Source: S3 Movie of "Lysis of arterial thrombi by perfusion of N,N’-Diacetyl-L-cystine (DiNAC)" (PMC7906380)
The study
The authors perfuse lightly heparinized pig whole blood through a narrowed (stenotic) glass capillary coated with fibrillar type I collagen, under arterial high-shear conditions meant to produce platelet-rich white thrombi. They then perfuse known or proposed thrombolytic agents and follow the thrombus area.

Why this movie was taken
It is the negative control. Blood is driven by a syringe pump (initial wall shear rate 3,500 per s in the stenosis) until upstream pressure has risen by 30 mmHg; the perfusate is then switched to phosphate-buffered saline (PBS), with no agent, at 1 ml/min for an hour. One panel, colour view through a dissecting microscope; no fluorescent marker is described. The tube lies horizontally with the stenosis left of centre. Inner diameter 1.5 mm, stenosis 60-80% by diameter. Images were captured at 5 frames per second, but playback speed and how much of the hour is shown are not stated; no clock or scale bar is visible in the two frames seen. Flow direction is not stated.

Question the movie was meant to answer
What happens in the stenosis during blood perfusion, and does any material there change during perfusion with PBS alone?

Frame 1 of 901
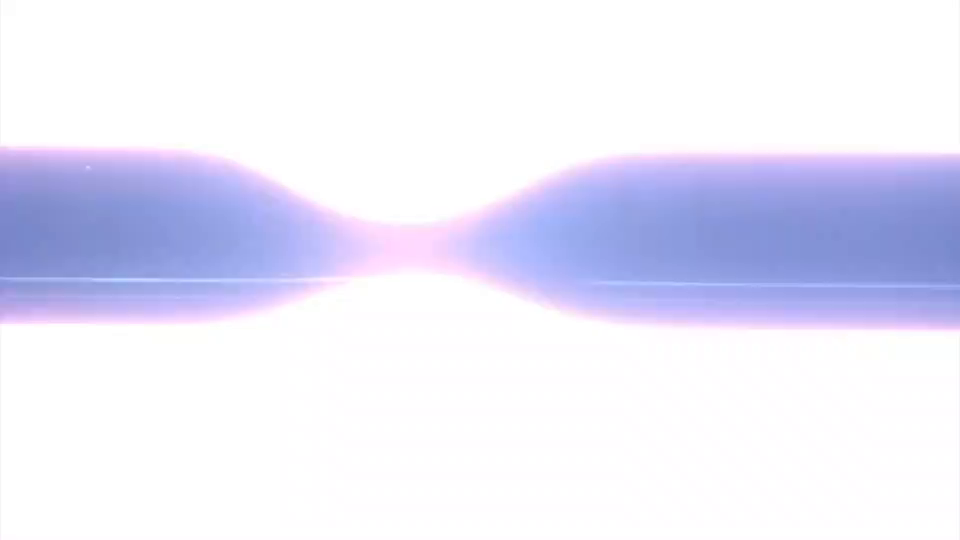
Whole pig blood is flowing, or about to flow, through a collagen-coated glass model of a narrowed artery that has no endothelium to restrain platelets. Red cells absorb the transmitted light, so the filled lumen looks dense in the wide segments and paler at the throat, where the light path through blood is short. The throat is roughly 30% of the full width, within the stated stenosis range.

In other high-shear work, plasma von Willebrand factor (VWF) binds collagen and stretches open, and platelets, pushed toward the wall by red cells, catch on it through GPIb. Collagen signalling through GPVI, with released ADP and thromboxane, then activates integrin αIIbβ3, which links platelets together through VWF and fibrinogen. Light heparin should limit thrombin and fibrin, favouring a platelet-rich clot.

The experiment will let any such clot raise upstream pressure by 30 mmHg, then replace blood with PBS, asking whether flow and washout alone remove it.

At present the lumen appears open: blood reaches both walls along smooth, nearly symmetrical contours, with no discernible mass in the throat. This is probably the start of perfusion, though a thin platelet layer could be hidden in the pale, overexposed throat, and one frame cannot show flow.

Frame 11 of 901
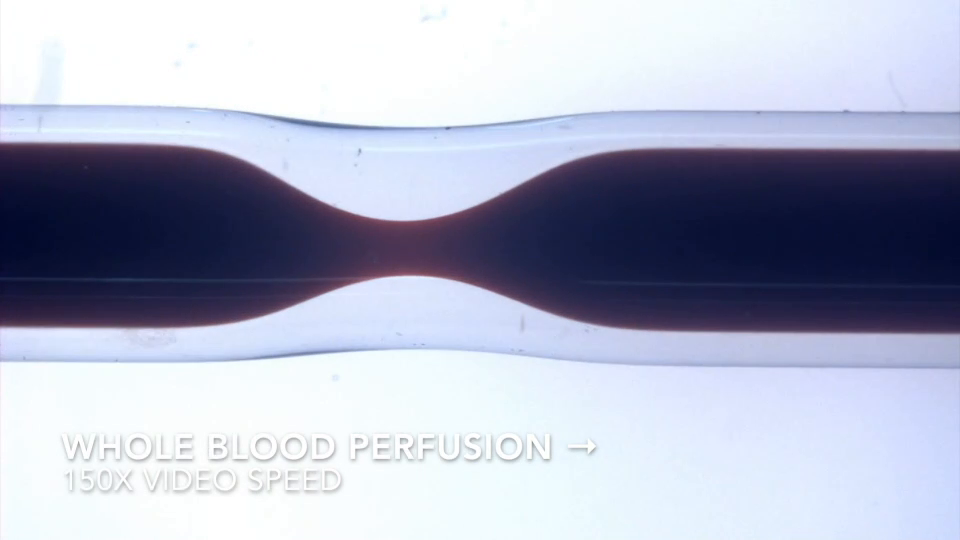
Whole blood is being perfused through the throat, and no clot is yet visible. The caption confirms the blood phase, and its arrow gives left-to-right flow, so the left segment is upstream. With the camera exposure corrected, red cells fill the lumen to smooth glass walls, and the throat is still only slightly translucent because its light path is short. The throat outline does not change, and no pale, red-cell-poor mass interrupts it; the darkening since the first frame is exposure, not a change in the blood.

At 150× speed, these ten frames would cover about 50 s if playback is near 30 frames per second. An apparently clear wall this early fits the lag reported in other high-shear collagen work, when VWF and the first platelets coat the surface before rapid aggregation. That is probably under way here, but single platelets and thin layers, especially on the near or far wall, would be invisible against such dense blood.

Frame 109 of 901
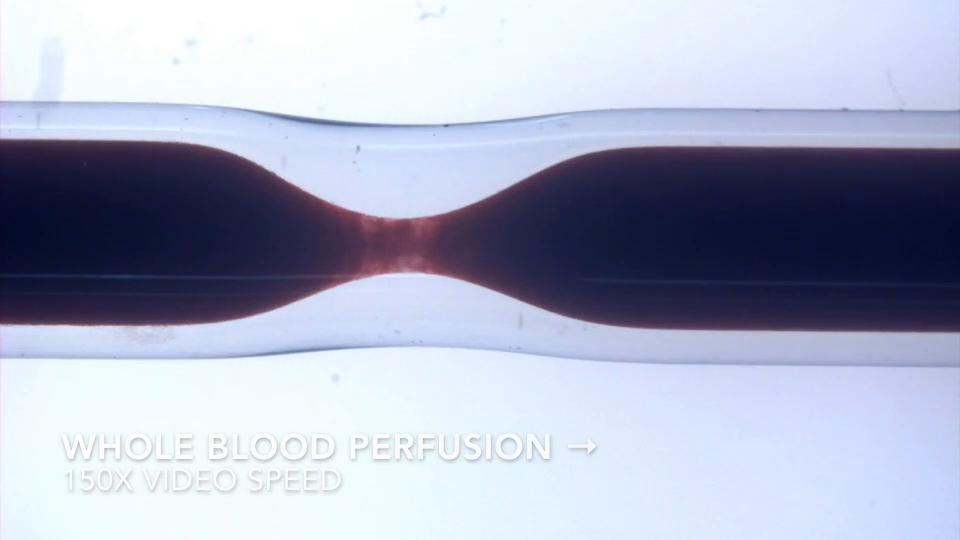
Platelets are now building a visible clot in the throat, where shear is highest, while the wide segments stay free of visible deposits. Faint pale patches first appear along both throat walls about a third to halfway through the interval, and the throat then lightens steadily to the end as more red cells are displaced. If playback is near 30 frames per second, this took about eight minutes.

The lag followed by growth fits VWF-dependent platelet capture; in other high-shear work, VWF and the first platelets coat the surface before rapid accumulation begins (PMC7596481). Growth is probably reinforced as the pump forces blood through a smaller opening and raises shear.

A single abrupt event interrupts this growth. A nearly white band excludes red cells across the whole throat, mostly just upstream of its narrowest point, and is gone within about 20 s, while the wide segments do not change. A brief platelet plug that broke loose under the rising pressure would explain it, but no fragment is seen leaving; a momentary gap in red-cell supply is also possible. The wall patches are slightly fuller after it and keep growing, so the event caused no visible net loss. This side view cannot give the remaining lumen size.

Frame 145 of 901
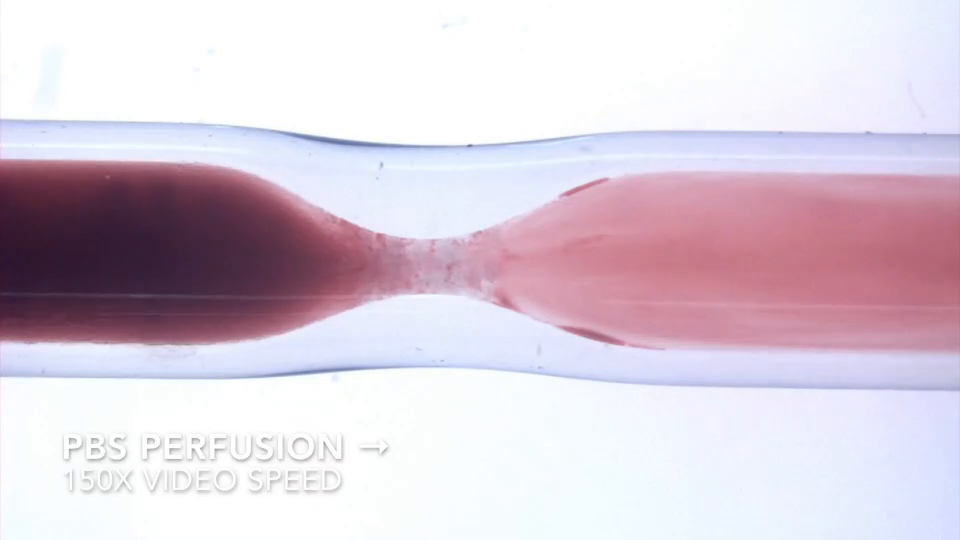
The perfusate is switched from blood to PBS, ending the supply of platelets and VWF and uncovering the clot. After a brief disturbance of the tube, probably from the changeover, dense blood remains at first; red cells then clear rapidly downstream, leaving dilute streaks. The throat now shows a mottled, pale mass extending upstream along the converging walls, as expected for a platelet-rich clot with some trapped red cells. Its whitening reflects red-cell washout, not new growth.

Dark, stationary crescents also appear on both walls just beyond the throat. They are probably red cells held in deposits or slow, separated flow, so my earlier impression of clean wide segments was limited by opaque blood.

The upstream segment stays much darker although PBS enters from that side. Settled red cells beneath lighter PBS, or slow flow behind the obstruction, could explain this. No substantial piece of the throat mass is seen leaving, but this is only the start of the PBS phase.

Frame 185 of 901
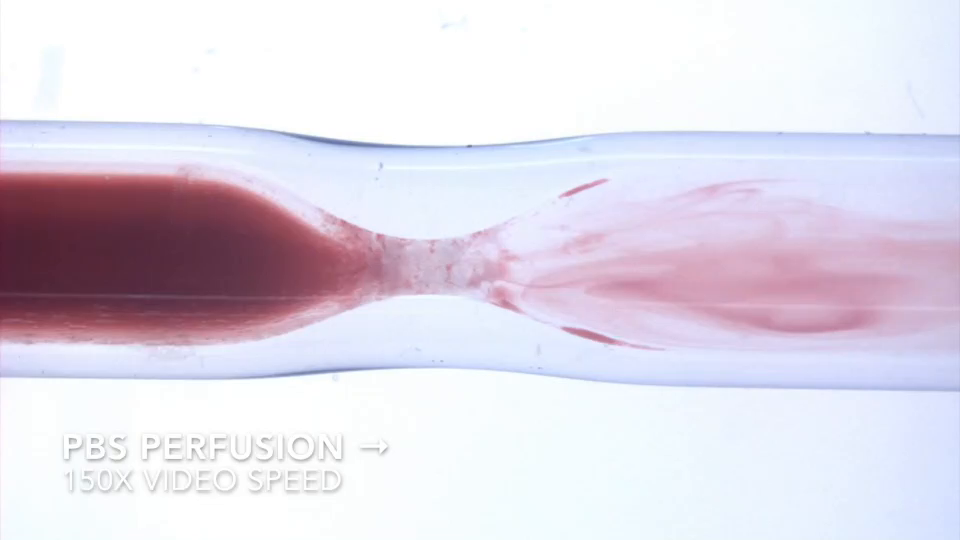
The platelet-rich clot holds in the throat while PBS strips loose red cells from around it. The mottled pale mass keeps its extent over roughly three minutes, if playback is near 30 frames per second, and no substantial piece is seen leaving. Probably the integrin αIIbβ3 bonds already formed among platelets, and their anchorage to collagen, resist the flow without fresh blood.

Red cells still emerge from the throat as thin streaks, so some channel remains open. They curl into changing loops beyond it, probably where the jet sheds recirculating flow, and the thinning is uneven, with denser bursts between clearer moments.

Upstream, the red-cell pool lightens and draws away from the walls, exposing pale deposits. At 1 ml/min, PBS should replace this visible volume within seconds, so the pool's persistence favours settled cells eroding slowly beneath the stream. The dark crescents beyond the throat stay fixed as nearby fluid clears, favouring cells held in deposits over free cells in slow flow.

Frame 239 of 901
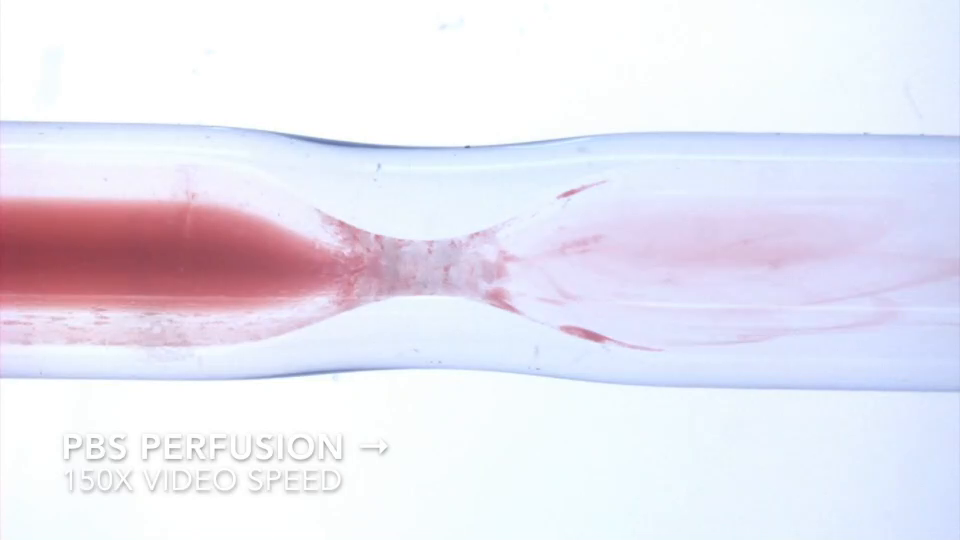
The platelet-rich clot stays anchored in the throat while PBS erodes the settled red cells upstream. Over about four and a half minutes, if playback is near 30 frames per second, the pool narrows from both sides and pales. Its inlet end lightens before the part next to the throat, as expected if PBS thins it from upstream. Nearly symmetrical narrowing fits a layer sinking along the bottom of a round tube seen from above. Fewer red cells therefore reach the throat, so the downstream streaks become fainter.

The retreating pool uncovers pale deposits with short, flow-aligned red marks along the upstream wall. These are probably collagen-bound platelets holding red cells, deposited during the blood phase rather than newly formed.

The throat mass keeps its extent, and the fixed crescents beyond it persist, though the upper one looks slightly thinner. So far PBS removes mainly loose cells; a side view could still miss slow loss from inside the clot.

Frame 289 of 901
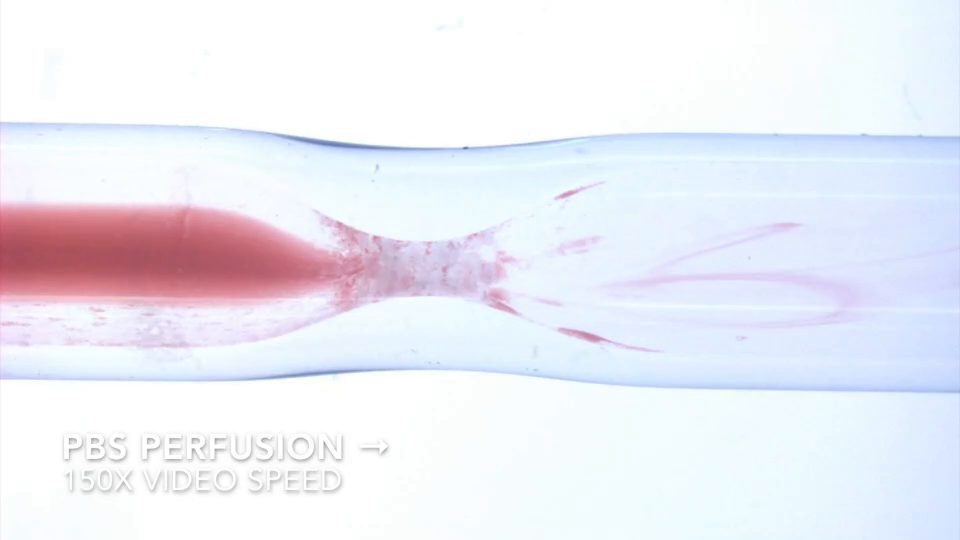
The platelet-rich clot continues to hold while PBS erodes the upstream red-cell pool more slowly. Over about four minutes, if playback is near 30 frames per second, the pool narrows slightly from both sides and pales a little. As the layer thins, PBS probably gains a wider path above it, so shear on its surface falls; red-cell aggregation could also help it resist. Fewer red cells now reach the jet: the diffuse cloud beyond the throat gives way to thin loops that change shape from moment to moment, consistent with recirculating flow.

The short red marks on the uncovered upstream wall stay in place, which supports attachment rather than settling. The crescents beyond the throat also persist without clear further thinning. Within the throat, the clot keeps its outline and mottling, with no substantial piece seen leaving. Continued red-cell outflow shows that a channel remains open, but not how wide it is.

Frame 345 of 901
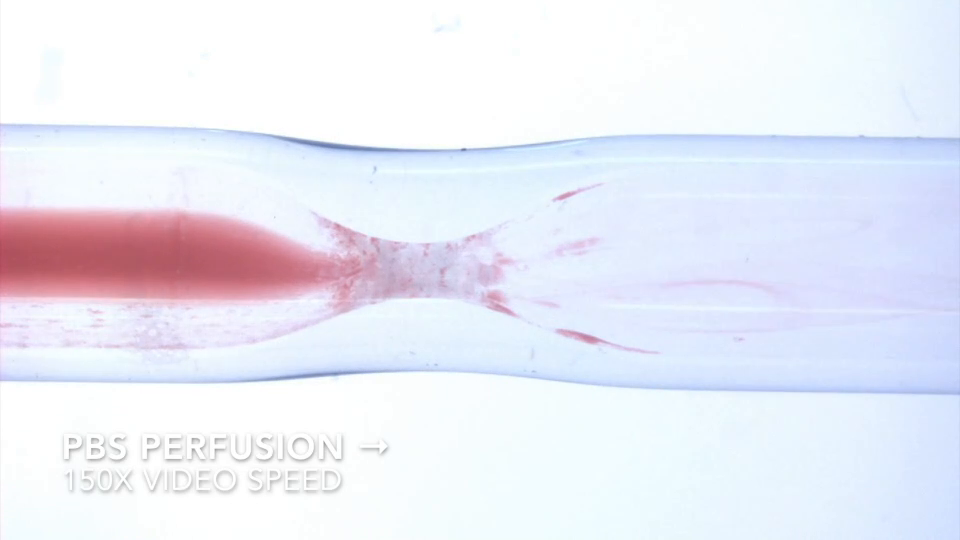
The platelet-rich clot withstands roughly another five minutes of PBS, if playback is near 30 frames per second, with its outline and mottling essentially unchanged and no substantial piece seen leaving. With no fresh platelets arriving, this points to bonds within the clot and to collagen that outlast the supply, though slow loss of single platelets would not show.

The upstream red-cell pool shrinks only marginally, so it is now a slow source of cells. Its release is irregular: the streaks beyond the throat thicken around mid-interval, then fade almost away, so the drop I described last time was partly a fluctuation. A loop near the lower side returns in much the same place, but for much of the interval arches and kinked strands also form on the upper side, often at the same time. Red cells therefore mark at least two paths, probably recirculation on either side of a jet. Changes in which path is marked need not mean that the residual channel has changed.

The wall-bound red marks upstream and the crescents beyond the throat stay fixed, as expected for cells held in deposits.

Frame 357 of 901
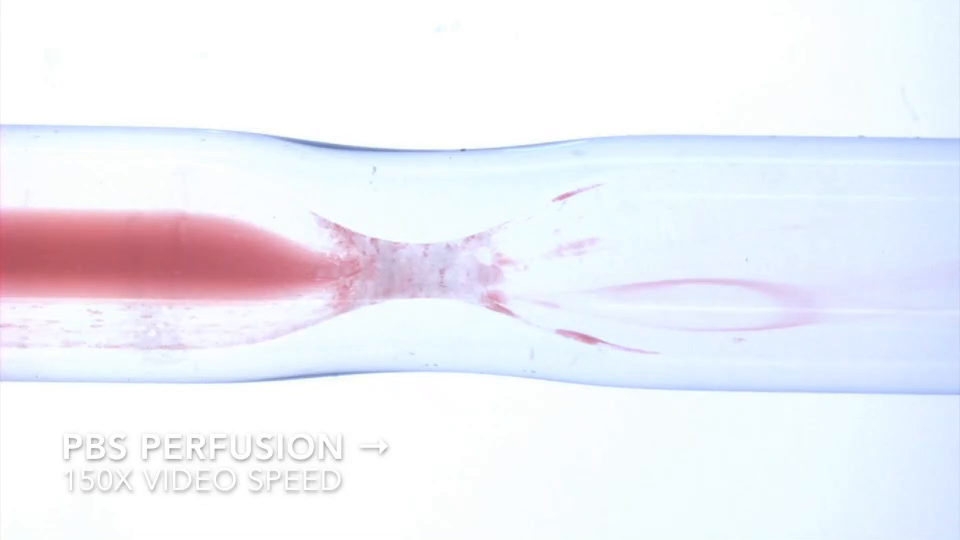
The platelet-rich clot does not visibly change over about another minute of PBS, if playback is near 30 frames per second. Its outline and mottling hold through the throat, and no substantial piece is seen leaving. The upstream red-cell pool, the red marks on the uncovered wall and the crescents beyond the throat also stay in place. The clot's bonds therefore still resist flow alone, although this interval is too short to reveal slow loss.

Only free red cells rearrange. Just beyond the throat, they gather into a nearly closed loop that repeatedly sharpens, shortens and lengthens while the surrounding fluid clears. Its return to the same side supports a persistent jet with a recirculation zone, where a few cells linger and trace the boundary. Its flickering probably reflects uneven release from the pool or small pump pulses, rather than clot breakdown. The brief darkening affects the whole view, so it is a lighting change, not released blood.

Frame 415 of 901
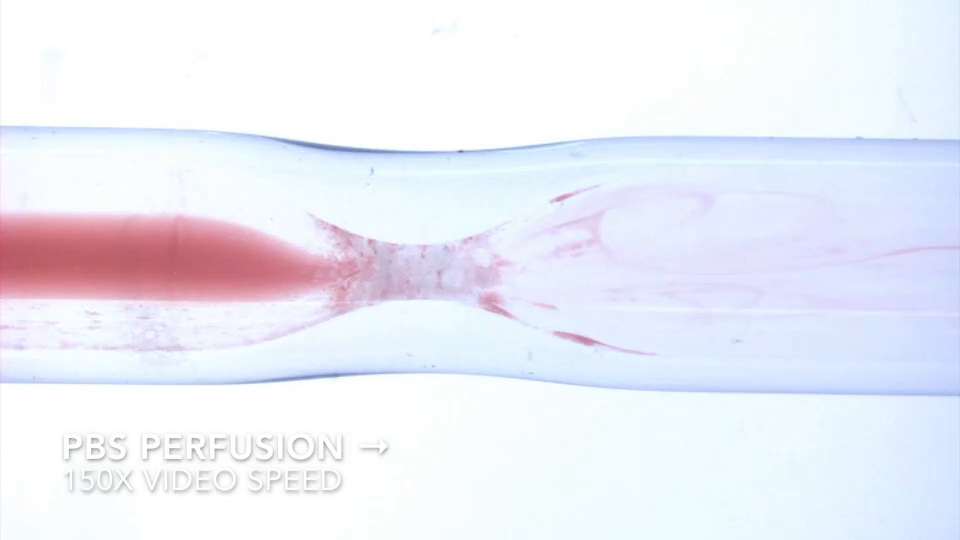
The platelet-rich clot still holds over roughly five minutes, if playback is near 30 frames per second, while the red cells leaving it alternate between paths. An upper strand appears early, the familiar loop on the lower side then dominates, and a long upper loop and a short lower hook later occur together. At the end the lower loop has faded and a broad recirculating loop lies near the upper wall deposits.

Because both paths had already carried cells, the final upper loop is not good evidence that the clot's outlet has changed. An unsteady jet, or red cells entering a different streamline, would be enough. A few platelets or trapped red cells lost or rearranged at the outlet could also redirect the jet without visibly altering the clot's outline.

No substantial piece is seen leaving. The upstream red-cell pool narrows only slightly, and the wall marks and crescents stay in place.

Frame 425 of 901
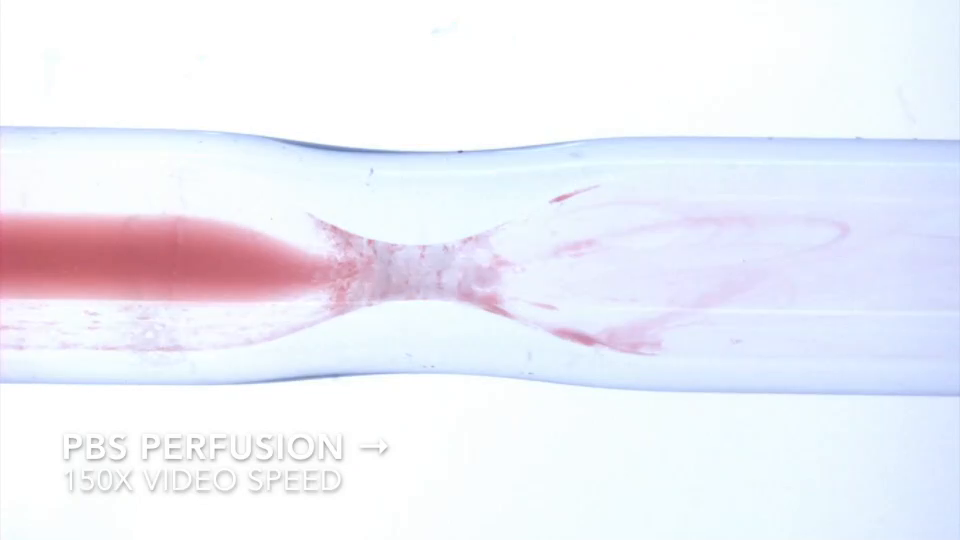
The platelet-rich clot holds over this short interval, about 50 s if playback is near 30 frames per second, while the red cells leaving it keep changing course. The upper loop gives way to a straight central strand, then to a broader burst with streaks reaching the lower wall. By the end, a long loop lies on the upper side and a diffuse plume of red cells gathers at the tail of the lower crescent.

Such rapid switching needs no change in the clot: an unsteady jet and irregular release of red cells, probably from the upstream pool, would be enough. The plume is harder to place. A small wisp already lies at the crescent's tail before the broader burst reaches that wall. It may be passing cells caught in slow flow, but cells shed from the crescent could contribute, although the crescent does not visibly shrink.

The clot keeps its outline and main mottling, no substantial piece is seen leaving, and the pool and upstream wall marks do not visibly change.

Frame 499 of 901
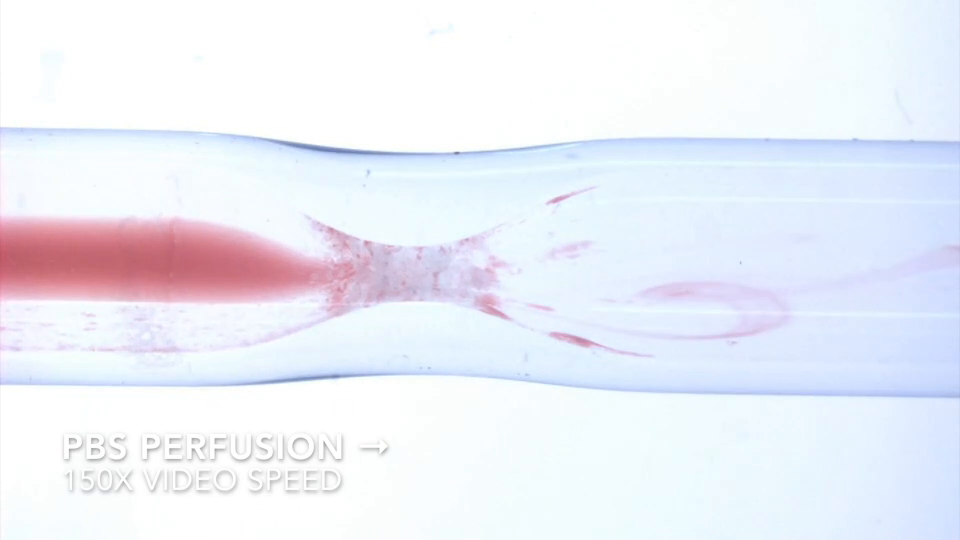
The platelet-rich clot keeps its outline and mottling through roughly another six minutes of PBS, if playback is near 30 frames per second, and no substantial piece is seen leaving. Bonds among platelets and to collagen therefore still resist flow alone, though slow loss of single platelets could be hidden.

Red cells leave in uneven pulses. First, the plume at the lower crescent's tail stretches into a dense sheet along the lower wall and out of view, then clears within about 20 s. The crescent itself keeps its size and density, favouring passing cells over shedding. Long upper loops and short lower hooks then form together several times, fade, and give way to a compact loop on the lower side.

At 1 ml/min, cells in the main stream should cross this view within about a second, so patterns lasting minutes must be refilled from upstream or held in slow flow, perhaps near the tube floor. The upstream pool narrows only marginally, and the wall marks stay fixed.

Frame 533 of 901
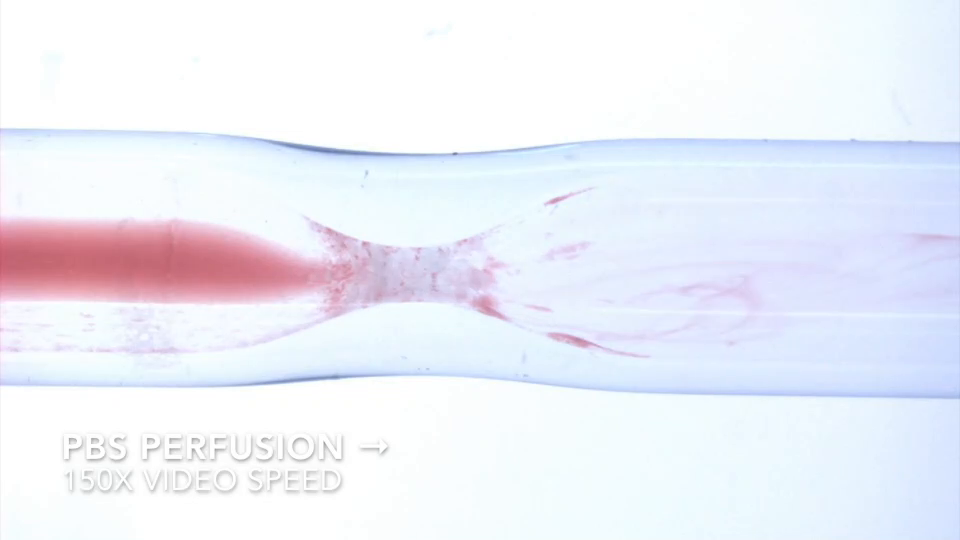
The platelet-rich clot still holds over nearly three minutes, if playback is near 30 frames per second, while the red cells leaving it mark two paths in changing proportions. The lower loop stretches and breaks up as an upper one appears beside it; cells then gather as a plume at the lower crescent while a long, narrow loop forms on the upper side. The lower loop returns faintly, a smaller plume follows at the same crescent, and a thin tangle remains.

This recurrence supports an unsteady jet and recirculation rather than progressive clot damage. The crescent keeps its shape after both plumes, so they are probably mainly passing cells held in slow or reversed flow along the wall. Such trapping could also explain why red cells collected there during the blood phase. Slight shedding cannot be excluded.

The red patch at the clot's lower outlet looks briefly fuller, probably from cells passing through. The clot's outline and main mottling persist, no substantial piece is seen leaving, and the upstream pool barely changes.

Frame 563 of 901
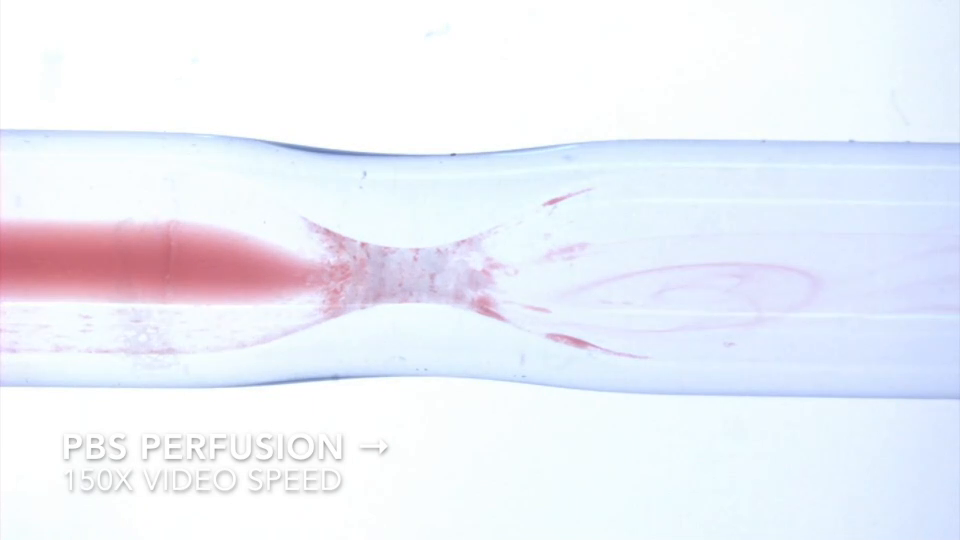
The platelet-rich clot keeps its outline and mottling through another two and a half minutes or so of PBS, if playback is near 30 frames per second. Its bonds still hold without fresh platelets, and no substantial piece is seen leaving.

Free red cells again rearrange beyond it. A long strand extends downstream on the upper side while the lower loop sharpens; both then fade, and a longer, nearly closed ellipse forms. The similar path at varying density and length supports recirculation fed by uneven release from the upstream pool, which barely changes.

A small red fleck near the lower wall, beyond the tail of the lower crescent, stands out as the fluid around it clears. It is not a new arrival: it has kept the same place since red cells first cleared from that part of the tube, about half an hour earlier. It is therefore probably a few cells held on a deposit or on collagen since the blood phase, and not evidence of a fragment shed from the clot under PBS.

